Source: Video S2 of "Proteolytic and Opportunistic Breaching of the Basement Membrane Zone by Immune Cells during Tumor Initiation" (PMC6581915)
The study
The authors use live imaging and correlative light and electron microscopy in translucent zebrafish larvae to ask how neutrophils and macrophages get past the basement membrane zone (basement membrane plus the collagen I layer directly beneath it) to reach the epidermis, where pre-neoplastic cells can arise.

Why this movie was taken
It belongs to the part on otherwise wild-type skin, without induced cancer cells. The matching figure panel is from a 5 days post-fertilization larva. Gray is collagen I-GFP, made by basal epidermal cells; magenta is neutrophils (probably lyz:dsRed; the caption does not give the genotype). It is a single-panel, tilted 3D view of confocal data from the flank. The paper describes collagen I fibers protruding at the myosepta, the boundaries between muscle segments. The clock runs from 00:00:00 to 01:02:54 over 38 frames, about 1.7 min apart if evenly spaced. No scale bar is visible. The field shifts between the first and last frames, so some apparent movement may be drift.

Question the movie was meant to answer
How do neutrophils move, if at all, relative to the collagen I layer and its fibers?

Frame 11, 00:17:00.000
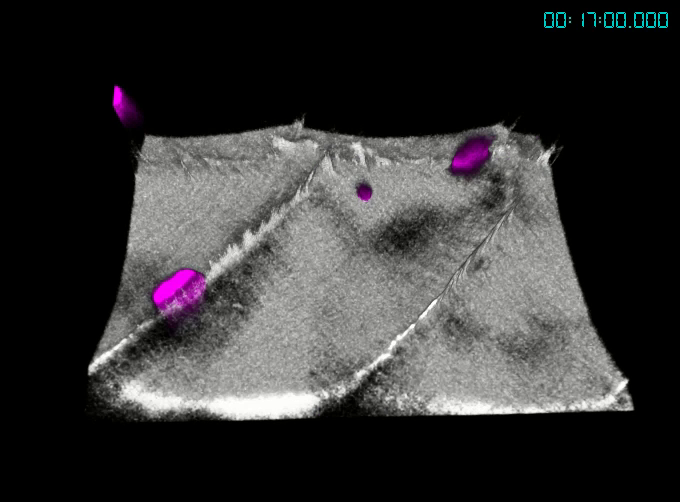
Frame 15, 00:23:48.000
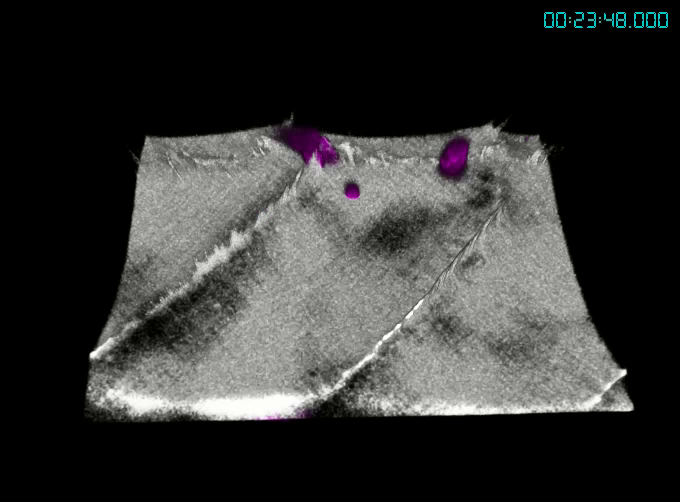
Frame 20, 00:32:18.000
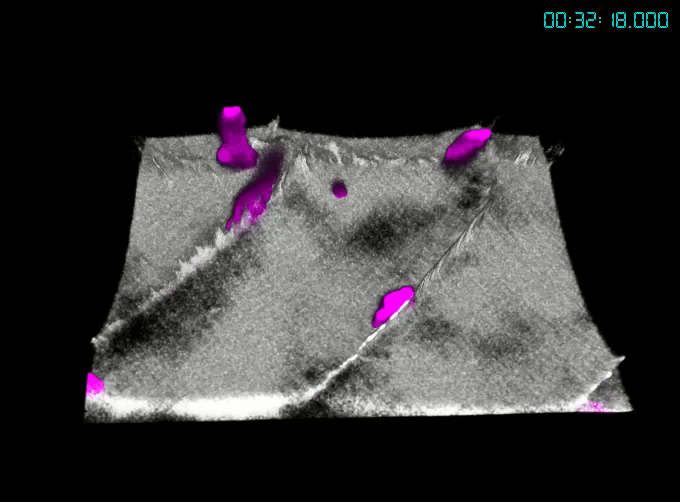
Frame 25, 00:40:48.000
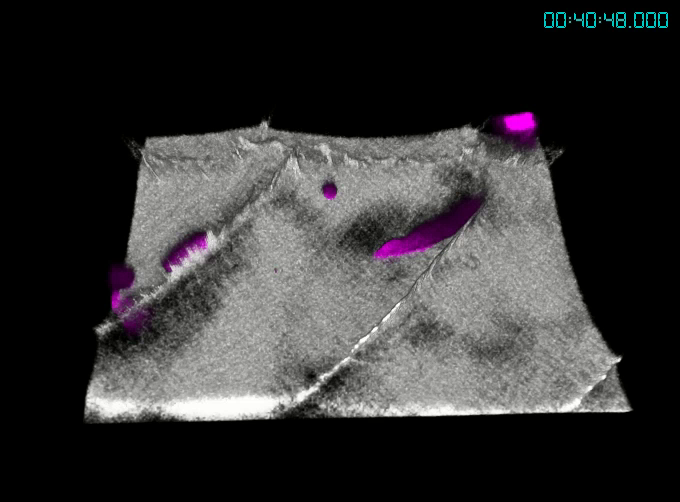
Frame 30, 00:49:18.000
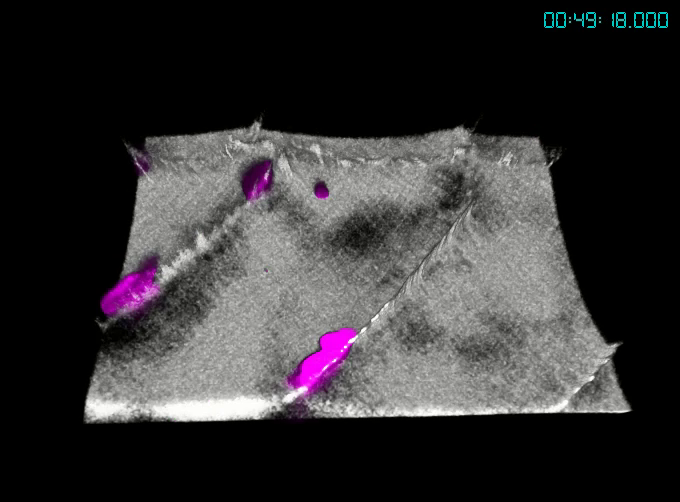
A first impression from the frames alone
Traffic along the myosepta looks one-way. Seen: every sustained run along a ridge goes from the near margin to the far margin. The first ridge has four (frames 10-14, 18-20, 22-30, 30-31) and the second ridge two (frames 19-23 and 30-33). I see no sustained descent. Neutrophils did reach the far ends without descending: the first cell paused at the first ridge's end in frames 5-7 and turned back, and others occupied the second ridge's end in frames 11-20 and 26. Inference: contact guidance by fibers gives an axis, not a direction. One-way use suggests a second cue, such as a chemoattractant gradient, flow, fiber slant that works like a ratchet, or a cell source beyond the near margin. The earlier notes discuss reuse of the ridges but not this polarity. If each run were independent and unbiased, six of six in one direction would occur by chance about 3% of the time. The sample is small and the runs may not be independent.

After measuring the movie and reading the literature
Neutrophils climb muscle-boundary fibers one way in one larva
In one hour of one larva without induced cancer cells, all seven runs of neutrophils along two collagen ridges between muscle blocks went the same way, probably toward the flank's horizontal midline, but cells also came into view almost only from the opposite side, so the movie does not show that anything steers them.

What could not be tested comes first. There is one larva, no known dorsal-ventral orientation, no intervention, and the only other movie shows macrophages without ridges. The one decisive check available, where cells enter, came out against a second cue. Of 21 automated detections far from any earlier cell, 13 lie near the near margin and 2 at the far side, and both of those two are cells already in view. The list includes some fast cells counted again, but the asymmetry is plain, and the first reader named near-margin entry as a refuter.

The pattern itself is real here. I corrected the sideways drift using a stationary dark hole and plotted magenta along both ridges against time. Seven of seven runs go from the near foot to the far end: the first reader's six plus one short run. Their steps over 8 px are 25 up and 0 down. The same rule applied to nine off-ridge tracks gives 16 up and 7 down. So downward movement is detectable, and the field as a whole also tilts far-ward. One cell beside ridge 2 slips about 10 px and later drops 26 px after leaving it.

The destination makes the traffic less surprising. The far seam carries fiber tufts, and spikes beyond it are set back from the ridge ends, as at a chevron apex. I infer that it is the horizontal myoseptum; Fig. S2C shows that layout. Cells there park, glide left (frames 14-17) or right (frames 36-38), or leave view. The paper reports that neutrophils prefer this seam in wild-type larvae, that its barrier has gaps, and that myoseptal collagen may form "highways" to weak spots.

About eight visits to the far ends gave no descent. That hints at retention or sideways preference, but several visits are the climbers themselves and identities are inferred. An attractant, imaging or mounting effects and chance remain possible. The chance figure of 0.02-0.03 assumes independent runs, which is doubtful.

Fig. 3I is a mirrored copy of this movie showing only the first climb. No passage or figure I examined counts directions. In vitro work already shows ridges giving neutrophil-like cells an axis and an electric field giving direction.

Verdict: observation confirmed for these seven runs; interpretation partly supported. Fibers as an axis fits; a second cue is untested. One-sided entry to a known gathering place is the leading explanation. The useful test is to follow cells that start on the horizontal myoseptum, in several larvae, and ask whether they ever descend dorsal or ventral septa.

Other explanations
1. A directional second cue (attractant, irritation from mounting or imaging, electrical field or flow): about 20%. For: 0 descents in about eight far-end visits; off-ridge steps also tilt far-ward, 16 of 23, which would fit a field-wide cue. Magenta area rises from about 2,300-3,900 px early to 7,500-10,200 in frames 35-38, but perspective and brightness also change it. Against: one-sided entry alone gives upward runs and an upward tilt; the first cell moves both ways along the seam.

2. Chance in a small, correlated sample: about 10%. Seven runs, two ridges, one larva, overlapping in time.

3. Fiber slant acting as a ratchet: about 3%. On-ridge steps are more one-sided than off-ridge ones (25/0 against 16/7), which a ratchet, persistence or one-sided entry would all give. Slant against direction was not tested.

4. Artefact: about 2%. Drift is sideways and corrected. The opaque rendering could hide cells on the other face of the collagen, but the same measurement does detect downward steps off the ridges (7).

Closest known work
PMC6581915 (opened in passages, with figures; nearest, the source paper): same movie, guidance along myosepta, and gathering at the horizontal myoseptum. Left as new: only the direction count, 7 of 7 runs upward and 0 descents in about eight far-end visits, in one larva.

PMC9092214 (opened, passages): neutrophil-like cells on nanoridges. Ridges give a bidirectional axis; an electric field adds a one-way bias. Same principle as the two-cue idea, but in vitro with an imposed field.

PMC6080847 (opened, passages): the collagen I-GFP line, with collagen tethers extending into myosepta. Track structure only; the passages give no neutrophil direction.

PMC7604347, PMC3413999 (search abstracts only): zebrafish neutrophil migration maps and drift-diffusion in injury or resolution.

PMC12470623 (search abstract only): asymmetric patterns bias osteoblastic cells one way; a lead for the ratchet rival.

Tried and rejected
Drift as the cause: rejected; it is sideways and corrected. Hidden descents in frames 33-38 and at the ridge 2 end in frames 5-8: only a slip of about 10 px and off-ridge moves found. My first statement that off-ridge cells show little far-ward bias: withdrawn after counting 16 up and 7 down. Replication in mmc2: no ridges in view. Magenta area as a recruitment count: not relied on.

